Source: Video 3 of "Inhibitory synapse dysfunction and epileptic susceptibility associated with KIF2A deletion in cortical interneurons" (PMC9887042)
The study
KIF2A is an atypical kinesin that depolymerizes microtubules. The authors delete it in forebrain GABAergic neurons of mice with Dlx5/6-Cre-eGFP and examine interneuron development, inhibitory synapses and behaviour.

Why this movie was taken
It is the control for live imaging of interneurons at mid-cortical position, to be compared with a similar movie of a mutant slice. It shows a 250 µm coronal brain slice from an E13.5 control embryo, kept in culture. Dlx5/6-Cre-eGFP-positive cells appear dark on a pale background (inverted grey). Coloured lines are tracks of individual cells, made manually with MTrackJ; colours appear only to tell tracks apart. Single panel, 10x objective; each image combines 5 planes 4 µm apart. Images were taken every 2 min; slices were filmed for 8–12 h and 6 h were used for analysis, but the span of this file is not stated. No clock or scale bar is visible in the frames seen. Black corners lie outside the image.

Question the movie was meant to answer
How do individual labelled interneurons in a control slice behave over time, in terms of path, direction, distance and speed?

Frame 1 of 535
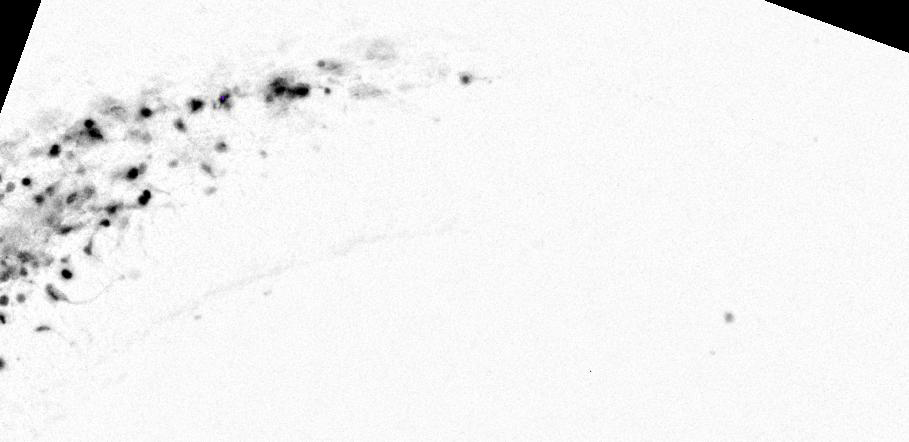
Interneurons born in the ventral forebrain are invading the embryonic cortex. The Dlx5/6-driven eGFP marks these GABAergic cells and leaves the surrounding cortical cells unlabelled. In other work, such neurons migrate tangentially in a superficial and a deeper stream. Each extends a leading process that samples guidance cues and often branches; the centrosome and a swelling move into it, and then microtubule pulling and actomyosin contraction at the rear bring the nucleus forward in a jump. Migration is therefore saltatory, and choosing among branches sets direction. KIF2A trims microtubule ends and could influence process length, branching and nuclear movement; this control shows those behaviours with the kinesin intact.

At the start, the invasion is partial. Labelled cells crowd one side, probably the ventrolateral entry, and thin to a tapering superficial band, presumably beneath the pia, with a lone soma near its tip. Most of the cortex beyond is almost empty of label. Several cells are elongated, and one deeper cell has a long, curved, thin process reaching away from the crowd into unoccupied tissue, as expected of a leading process. Rounder somata may be pausing or have processes out of focus. A single frame shows polarity but not movement, so direction and speed remain to be seen.

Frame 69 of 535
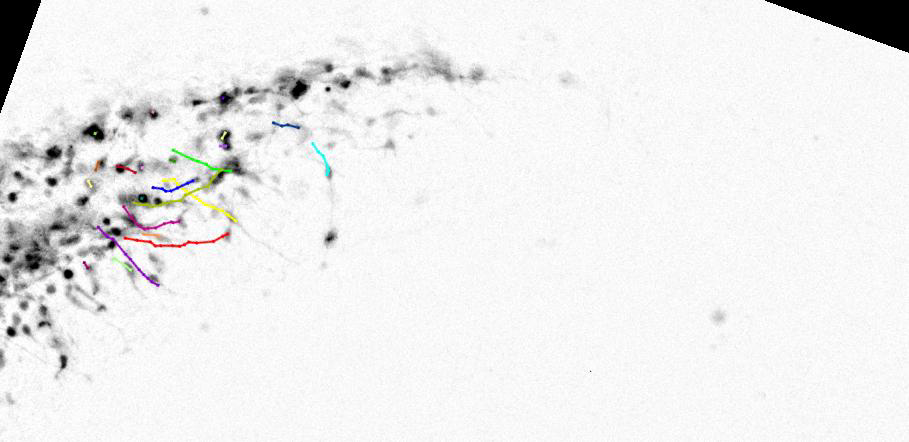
The interneurons are now advancing individually, mostly away from the crowded entry side and into unlabelled cortex, and several dive deeper as they go. Their movement is uneven, as expected of saltatory migration. One deep cell runs quickly and obliquely inward over roughly the first third of the interval, then almost stalls; another starts inward and bends onto a tangential course, while a neighbour creeps beside a stationary soma before moving off faster. Such turns could reflect a switch between leading-process branches, but branch choice is not resolved here.

Several round, bright somata barely move throughout, which supports the idea that they are paused, though some may be settled or unhealthy.

Beneath the presumed pia, the superficial stream fills in and faint cells appear beyond its former tip. From below it, one cell drops toward the deeper cortex in the middle of the interval, then slows. Ahead of it, a diffuse, grainy body drifts inward and condenses into a compact soma at the end of a thin process-like strand between the two, probably a cell migrating into the imaged depth. Interneurons therefore seem able to leave the superficial route, perhaps toward the deep stream.

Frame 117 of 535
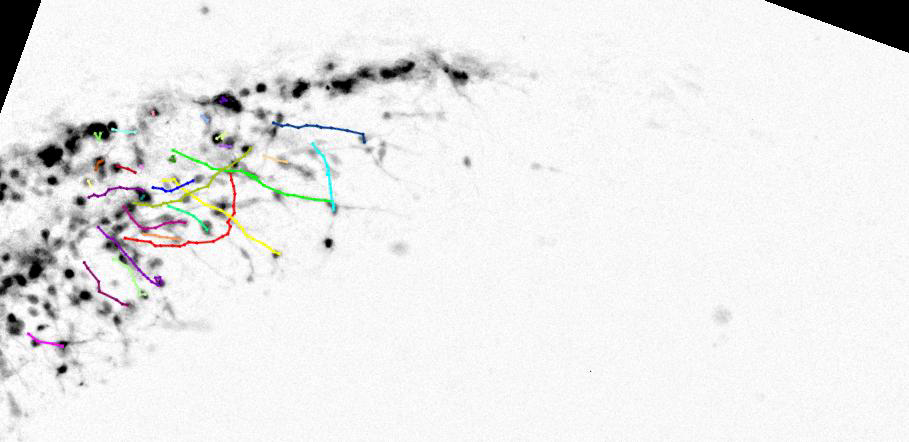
The interneurons are changing course as well as pausing, and not all turns lead deeper. One cell that had run tangentially swings almost a right angle toward the presumed pia, and another keeps climbing obliquely that way. Conversely, a cell just beneath the superficial stream halts, runs tangentially, then turns abruptly inward. Local choices thus redirect cells both ways, probably as a different leading-process branch takes over, although the branches are not resolved.

Pauses and bursts now separate clearly. One cell moving obliquely inward advances in small steps over the first third of the interval, waits for about ten frames, leaps at mid-interval, then goes on in shorter steps, consistent with intermittent nuclear advance. The earlier fast deep cell merely jitters in place, so its arrest lasts.

The descending cell hardly moves at first, drops in one short jump near mid-interval, then stalls again above the nearly stationary soma on its path. Faint elongated cells appear ahead of the crowd in formerly empty cortex, probably front-runners, though some may be entering focus.

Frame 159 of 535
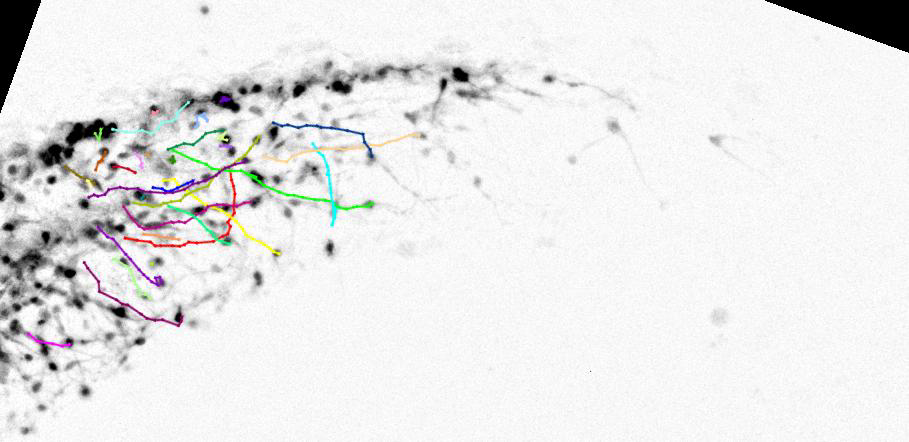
The interneuron invasion is pushing forward at its leading edge. Beyond the superficial stream, the front-runners now resolve as migrating neurons with somata and long, thin leading processes, which strengthens the earlier reading; some sharpening may still be cells entering focus. The furthest traceable one advances obliquely inward, pauses, then moves again. Behind it, another superficial cell casts a process far ahead into nearly empty cortex, as expected if processes explore before the nucleus follows.

Within the crowd, cells pause at different times. One below the superficial stream runs tangentially for most of the interval; another creeps, surges forward, then slows; a deeper cell reaches the margin, stalls and turns slightly back toward the presumed pia. Such staggered jumps suggest each neuron times its own nuclear advance.

Routes also remain reversible. A cell that had gone inward leaves its pause tangentially, while a long-stationary one climbs back to the superficial stream, showing exchange in both directions. The descending cell only inches toward the soma below.

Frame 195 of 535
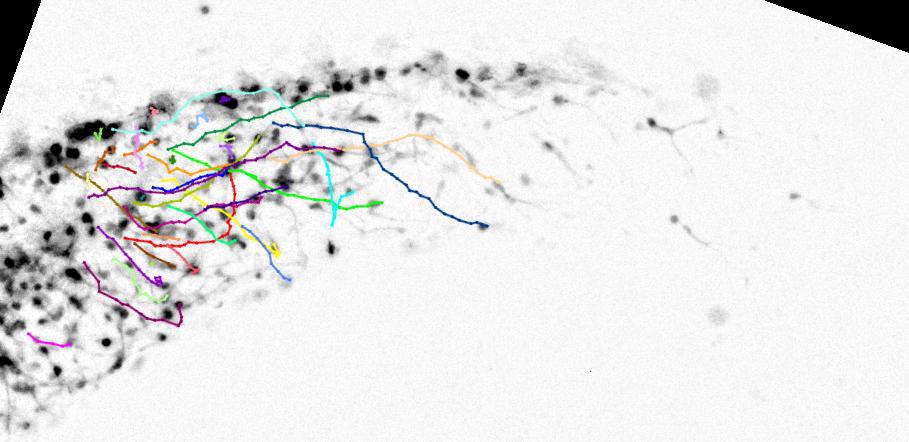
The front-running interneurons are now showing the link between leading process and cell body that earlier frames only implied. One advances obliquely inward throughout, its soma travelling along a path its long, thin process already marked, then slows at the end. Another, which had cast a process far ahead from the superficial stream, creeps, jumps forward, and now has a clearly forked leading process. This is the first resolved branch, and choosing between its arms probably sets the next direction. The furthest cell runs inward, then stalls.

Behind them, two tracked cells head deeper on separate schedules: one leaps, slows and leaps again, while the other pauses, turns inward and surges before slowing. Their staggered bursts again fit intermittent nuclear advance.

Exchange with the superficial stream continues both ways: one cell climbs into it while another runs along it, then drops out. The descending cell has reversed obliquely toward the presumed pia, so its stall was a change of course rather than a final stop.

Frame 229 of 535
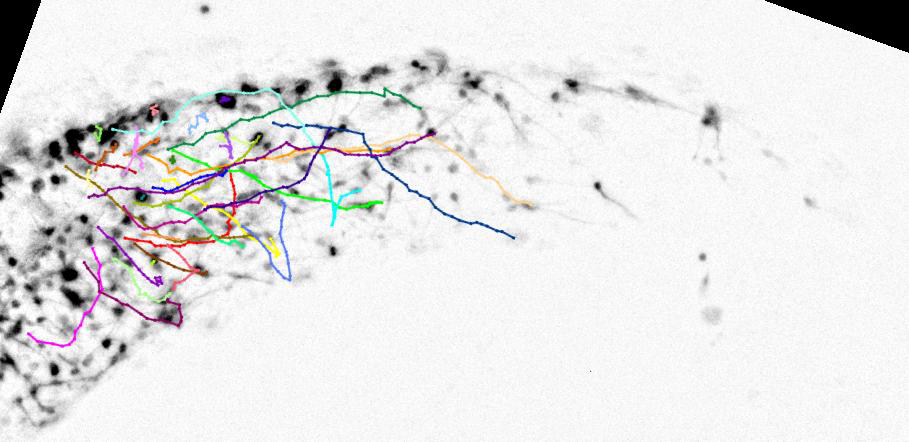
The forked front-runner has now let its soma catch up with its branch point: the cell body stretches forward, rounds up near the former fork, and then sends finer processes inward. The old arms disappear as this happens, so the cell probably remodels its branches after nuclear advance, although which arm it followed is unclear. In a deeper pioneer, the leading process bends inward before the soma jumps that way, supporting process-led steering. Behind them, more somata extend or advance along the superficial stream.

Turning dominates behind the front. One deep cell swings sharply toward the presumed pia, runs fast, then slows; another climbs that way, pauses, leaps and stops. A third waits at its inward endpoint for about half the interval, then doubles back in one quick run. Conversely, a cell beneath the superficial stream jogs, then drops inward. Neighbours turn oppositely at different times, so these turns probably reflect individual polarity choices rather than one tissue-wide signal.

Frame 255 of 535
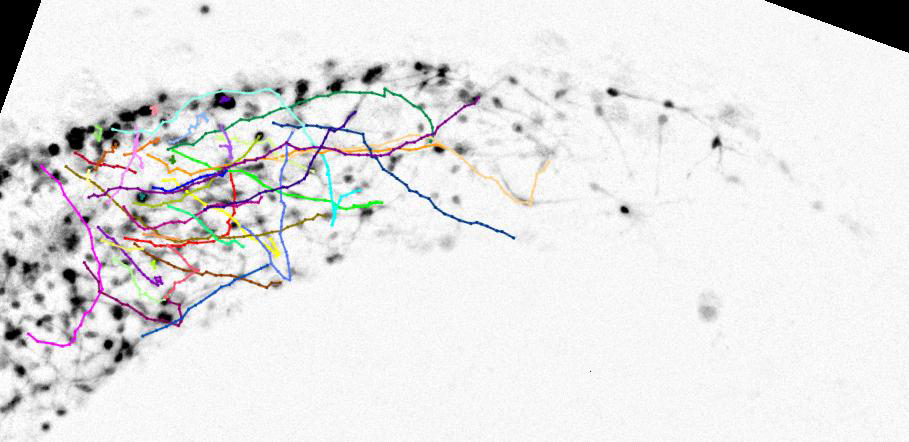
The interneurons are now jumping and changing course in clearly separable phases, and the innermost front-runner shows one nuclear jump step by step. Its round soma waits behind a separate swelling in the leading process, elongates, and within about three frames lands where the swelling had been. In other work, the centrosome enters such a swelling before the nucleus is driven into it [PMC4396449]. The soma then rounds up and fades beside an older diffuse body, probably leaving the imaged depth. Another pioneer, nearer the crowd, moves inward along its process in smaller steps, then rounds up and stops by mid-interval.

Several tracked cells turn toward the presumed pia, on different schedules. One climbs from mid-depth, another pauses before climbing, and a front-runner waits at its inward endpoint, then swings back sharply late on. Near the entry, one cell creeps, then surges toward the pia and away from the front. A cell by the superficial stream curves inward instead, so a shared pial cue is possible but unproven.

At the deep margin, a newly tracked cell runs steadily forward, consistent with a deep route. The superficial front-runners also keep advancing.

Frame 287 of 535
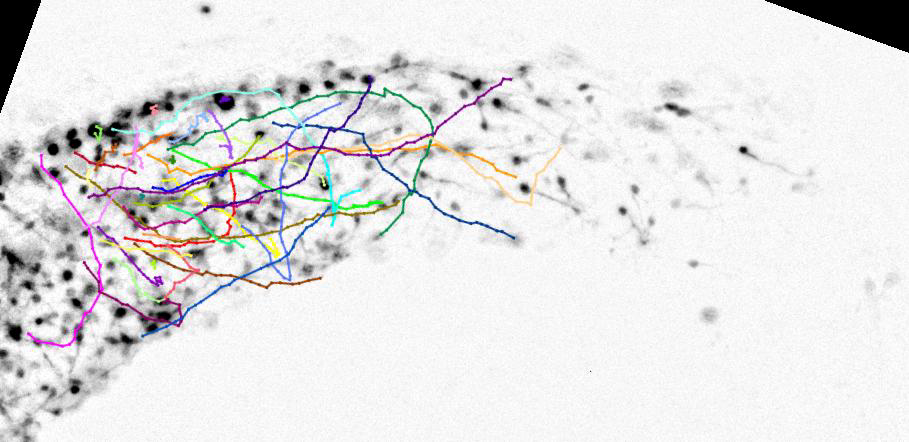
The leading interneurons are now turning exploratory processes into inward movement. At the front, two somata drop from the superficial side along paths already marked by long, inward-pointing processes and end beside the stationary deeper pioneer. Soma following process again fits process-led nuclear advance; shared guidance cues or substrate could explain their convergence. Another front-runner elongates along the superficial route, moves ahead, then compacts, while fainter cells extend the invasion beyond it.

Behind them, one cell finishes its climb into the superficial stream within about the first third of the interval, then stalls. Another does the opposite, curving out of that stream and running inward and partly back toward the entry. Net invasion therefore tolerates individual reversals.

The deep-margin cell that had seemed to run steadily now pauses for over half the interval, then surges obliquely toward the presumed pia. Its earlier run was probably one phase of saltatory migration, whereas its neighbour continues along the deep margin.

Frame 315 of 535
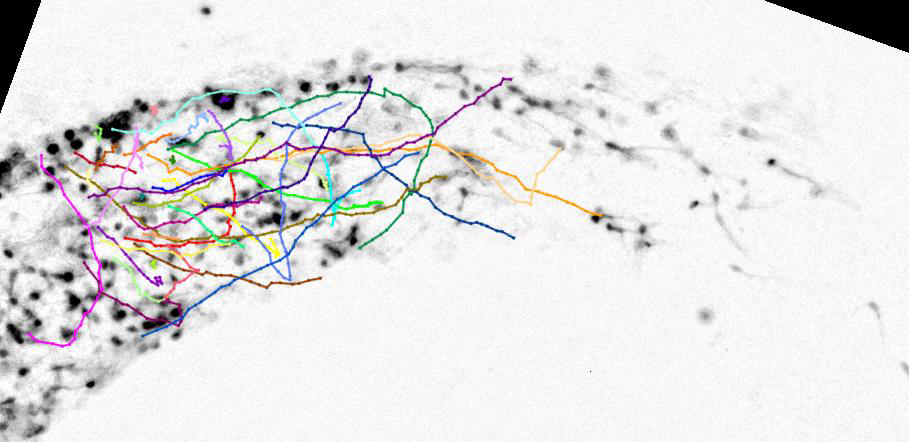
The vanguard interneurons are now advancing in offset bursts, and one tracked cell has caught up with the deep pioneers. It runs obliquely inward during the first half of the interval, then almost stops beside the pioneers that had already stalled. This strengthens the idea that cells converge there, perhaps on shared guidance cues or contacts, though neither is visible.

Ahead of them, a rounded deep cell barely moves until the last third, then stretches and shifts forward. A more superficial front-runner moves in two short steps behind a long inward process. Both suit intermittent nuclear advance. Farther out, a faint cell gains a long inward process and another body appears beyond it, though focus may contribute.

Behind the front, the cell from the deep margin climbs obliquely toward the pia and far forward, linking deep and superficial territories. A neighbour steps forward, pauses and steps again, while the cell that had doubled back toward the entry slows to a halt.

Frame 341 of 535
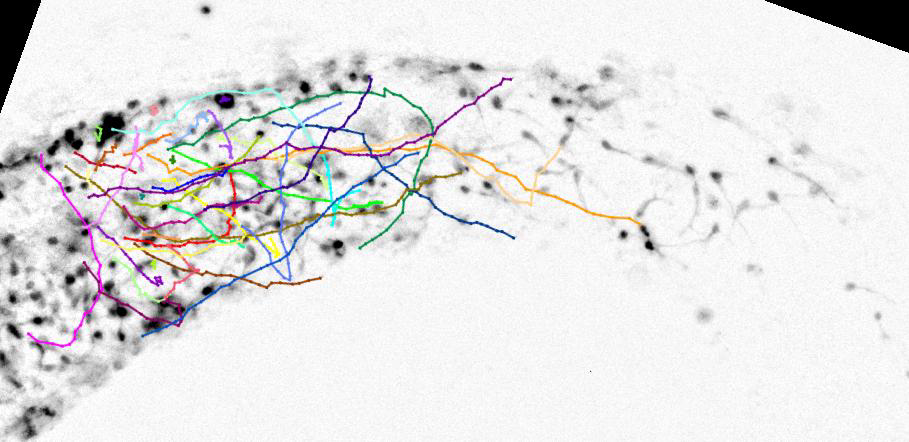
The leading interneurons are spreading outward and bending inward, again in separate bursts. The tracked cell that had reached the deep pioneers stays almost still for much of the interval, then leaps forward late and stops beside them. Its earlier stop was therefore a pause, consistent with intermittent nuclear advance. The pioneers themselves only inch inward while their fine processes change shape.

Farther ahead, several somata leave the superficial route and become visible with long, hooked processes curving toward the deep cortex. Probably these are leading processes that set new headings before the nuclei follow, perhaps guided by a shared cue, though focus may also help reveal them. Beyond them, a lone elongated cell appears to run well ahead along the tangential axis, whereas the furthest traceable cell hardly advances.

Another tracked cell behind the front makes only a short forward step. Most other tracks do not lengthen, but this alone cannot distinguish arrested cells from ended tracking.

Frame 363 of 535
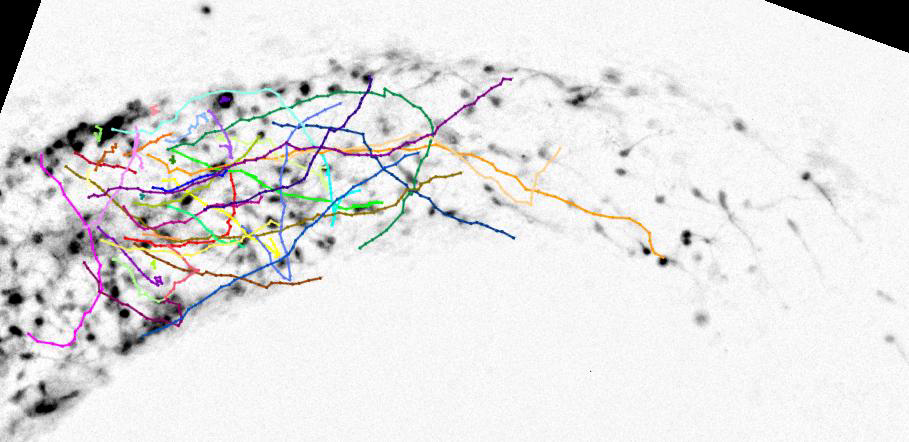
The deep pioneers' halt now looks like a long pause, as interneurons rearrange there and some move on. The tracked cell that had joined them turns sharply inward in the first half of the interval and slips past a neighbour before stalling slightly deeper. From the superficial side, another elongated soma runs inward along its process, rounds up and stops. Next to it comes a second soma, probably a pioneer that left the cluster behind a forward-pointing process, although overlap obscures its identity. These cells meet and separate, so contact does not trap them; a shared guidance cue or substrate could still draw them together.

Farther out, several interneurons keep their trailing or leading processes on inward-curving paths while their somata advance by small steps. The lone tangential cell moves ahead again, supporting it as a true front-runner.

Behind the front, several unchanged tracks end where no distinct soma remains, so they probably mark ended tracking or lost focus rather than arrest.

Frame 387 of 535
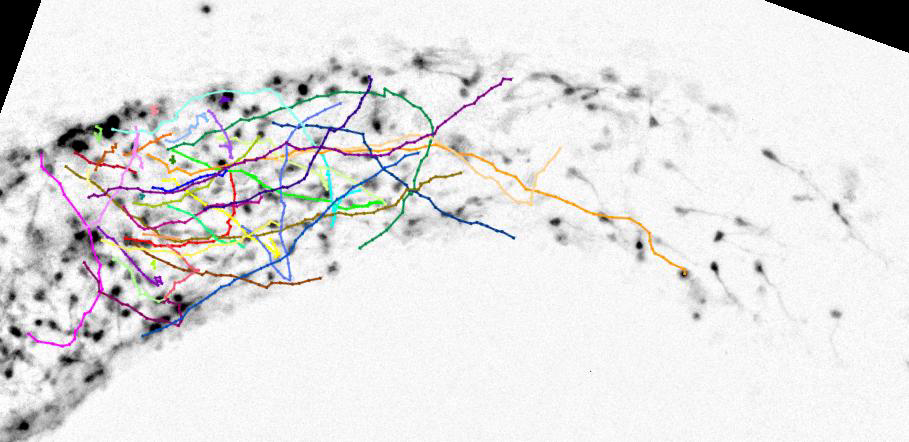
The leading interneurons are dispersing from their meeting place, and most are heading inward. The closely paired pioneers stretch and separate early: one soma, probably from that pair, moves forward along the tangential axis, pauses, then turns inward. Its long inward process is visible before the soma follows, and a neighbour behaves alike late in the interval, so the leading process again appears to fix the heading before nuclear advance. The cluster therefore acted as a temporary stop. Similar headings among separate cells suggest a shared cue or substrate, although neither is visible and contact repulsion could also help them part.

The tracked pioneer stays still at first, moves inward in short steps through the middle, then stalls, consistent with repeated small nuclear advances. Just inward of it, a diffuse, rounded body gives way to small compact spots, probably as cells shift into focus.

Farther out, one front-runner elongates, moves inward and then slows, while a more superficial cell starts later behind a long process. Their offset timing persists despite a common direction. Behind the front, another tracked cell leaves a long pause and runs obliquely inward in the last half, one of the longest moves of the interval.

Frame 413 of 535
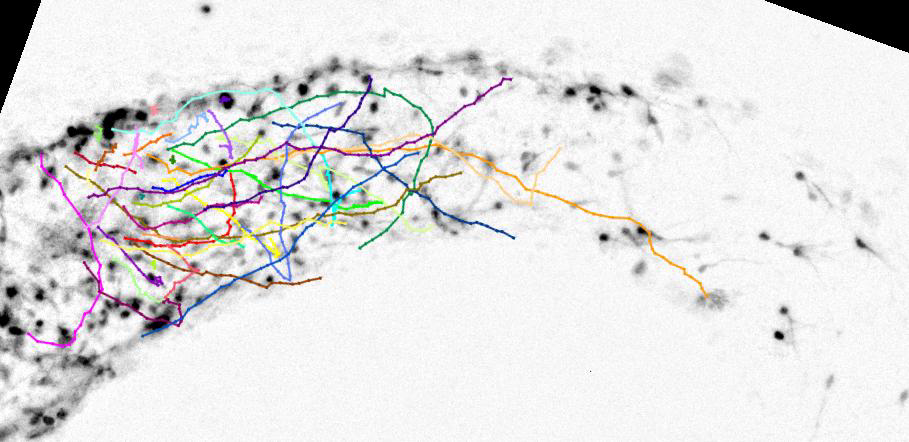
The vanguard interneurons keep heading inward on separate schedules. Of two neighbours beyond the old meeting place, the one nearer the entry runs inward, passes the other by about a third of the interval, then slows beside it as both stall. Unequal bursts along similar headings suggest a shared cue with individually timed nuclear advance.

A third front-runner steps tangentially, waits through the middle, then moves forward late. Farther out, a cell creeps inward and ends with several fine processes spread ahead, as expected of a branched leading process sampling directions.

The tracked pioneer jumps inward early and runs into diffuse bodies already lying ahead of it; together they become one hazy, then granular patch that barely moves. The cell may be leaving the imaged depth, flattening at the slice surface or dying, and overlap hides which part is its own. This standstill should not be counted as an ordinary migratory pause.

In the superficial stream, elongated cells give way to rounder somata, probably pausing. Deeper, the tracked cell that had just run inward hooks onto a tangential course and stops, while another tracked cell leaves a pause and runs steadily forward along the deep side.

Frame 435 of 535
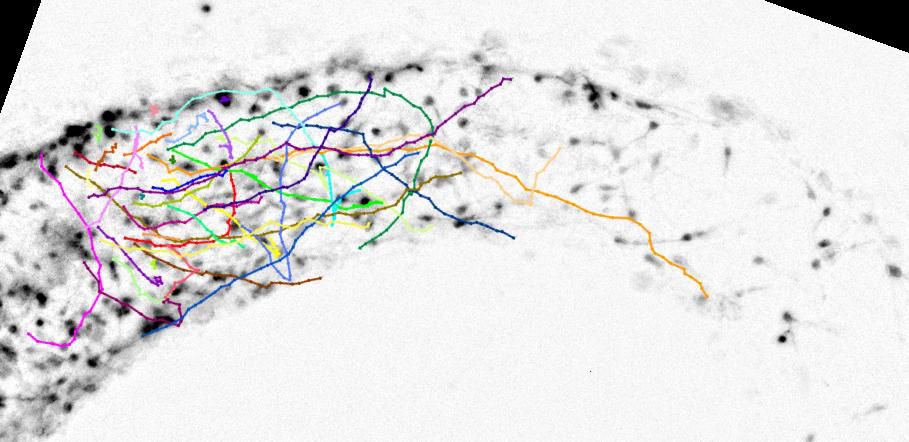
The vanguard interneurons keep migrating, and the common inward heading loosens. At the old meeting place, one soma first edges forward, then after mid-interval runs tangentially along a process already extended ahead of it and stops, another case of nuclear advance following the leading process. Farther out, a cell from the superficial side pauses, leaps inward through the middle of the interval, then slows near several others. The outermost front-runner instead elongates and moves obliquely inward in smaller, more continuous steps. Closer to the superficial stream, an elongated soma also descends.

The deep pair stays almost fixed, but one member keeps reshaping fine processes, so its halt looks like active exploration.

The granular patch at the tracked pioneer's last position fades without moving, while a smoother faint body stays at the track's end. Death is possible, but so is loss from the imaged depth: early in the movie a similar grainy body did the reverse and sharpened into a soma.

Behind the front, the tracked cell on the deep side continues its tangential run over about the first half, then stops. Near the entry, crowded somata rearrange and the superficial clump thins, probably through dispersal, though focus may contribute.

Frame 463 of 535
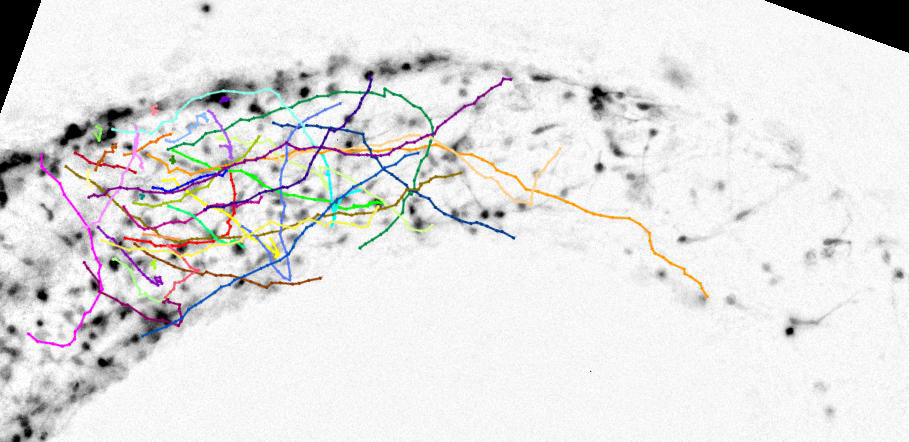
The long-halted deep pair of interneurons resumes activity, supporting the idea that its stop was exploratory. The two somata draw together by about mid-interval until they largely overlap, then a long process reaches outward and slightly toward the presumed pia. It is probably a leading process establishing a new heading: the somata have shifted little, so nuclear advance has not clearly followed. Overlap hides which cell owns it.

Beneath the superficial cluster, somata become visible progressively deeper, with long processes between them and the stream, consistent with continued departure inward. Near the old meeting place, a cell also holds a long process forward along the tangential axis. Farther out, one neuron elongates behind a leading process and stays that way, while two neighbours blur from compact somata into grainy outlines; they probably leave the imaged depth, though flattening or damage is possible.

The granular patch at the tracked pioneer's last position has almost vanished, and only the smoother faint body remains there. Because its neighbours blur in the same way, this change is weak evidence of death. Near the entry, a dense patch breaks up into separate cells, probably by dispersal, while several deep-margin somata stay put. No track lengthens.

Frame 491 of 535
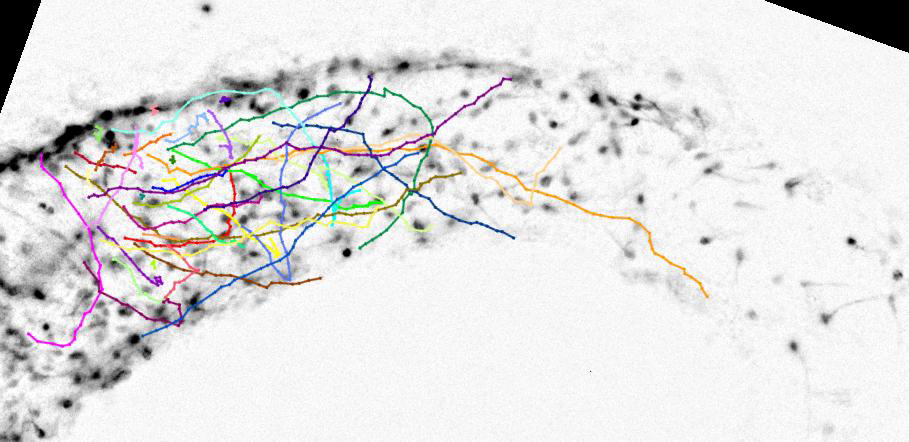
The deep pair of interneurons has separated, showing that the process raised at the last interval did set a new heading. Within roughly the first third of this interval, one soma advances outward and slightly toward the presumed pia, along the path that process had marked. It then stalls while again holding a long process ahead, so nuclear advance followed process extension and a new exploratory phase began. The partner stays behind, grows a process inward and only later inches that way. Their opposite headings suggest individual polarity choices, perhaps helped by contact repulsion.

Nearby, the neuron that had elongated shortens and rounds into a compact soma with little net movement, while the grainy outlines beside it fade, so it pauses as its neighbours are lost from view.

In the superficial stream, cells spread forward early and then largely hold position, while elongated neurons below extend the front. Near the deep entry, the dense patch thins further and somata become visible along the margin, consistent with continuing supply, though focus may contribute. No track lengthens.

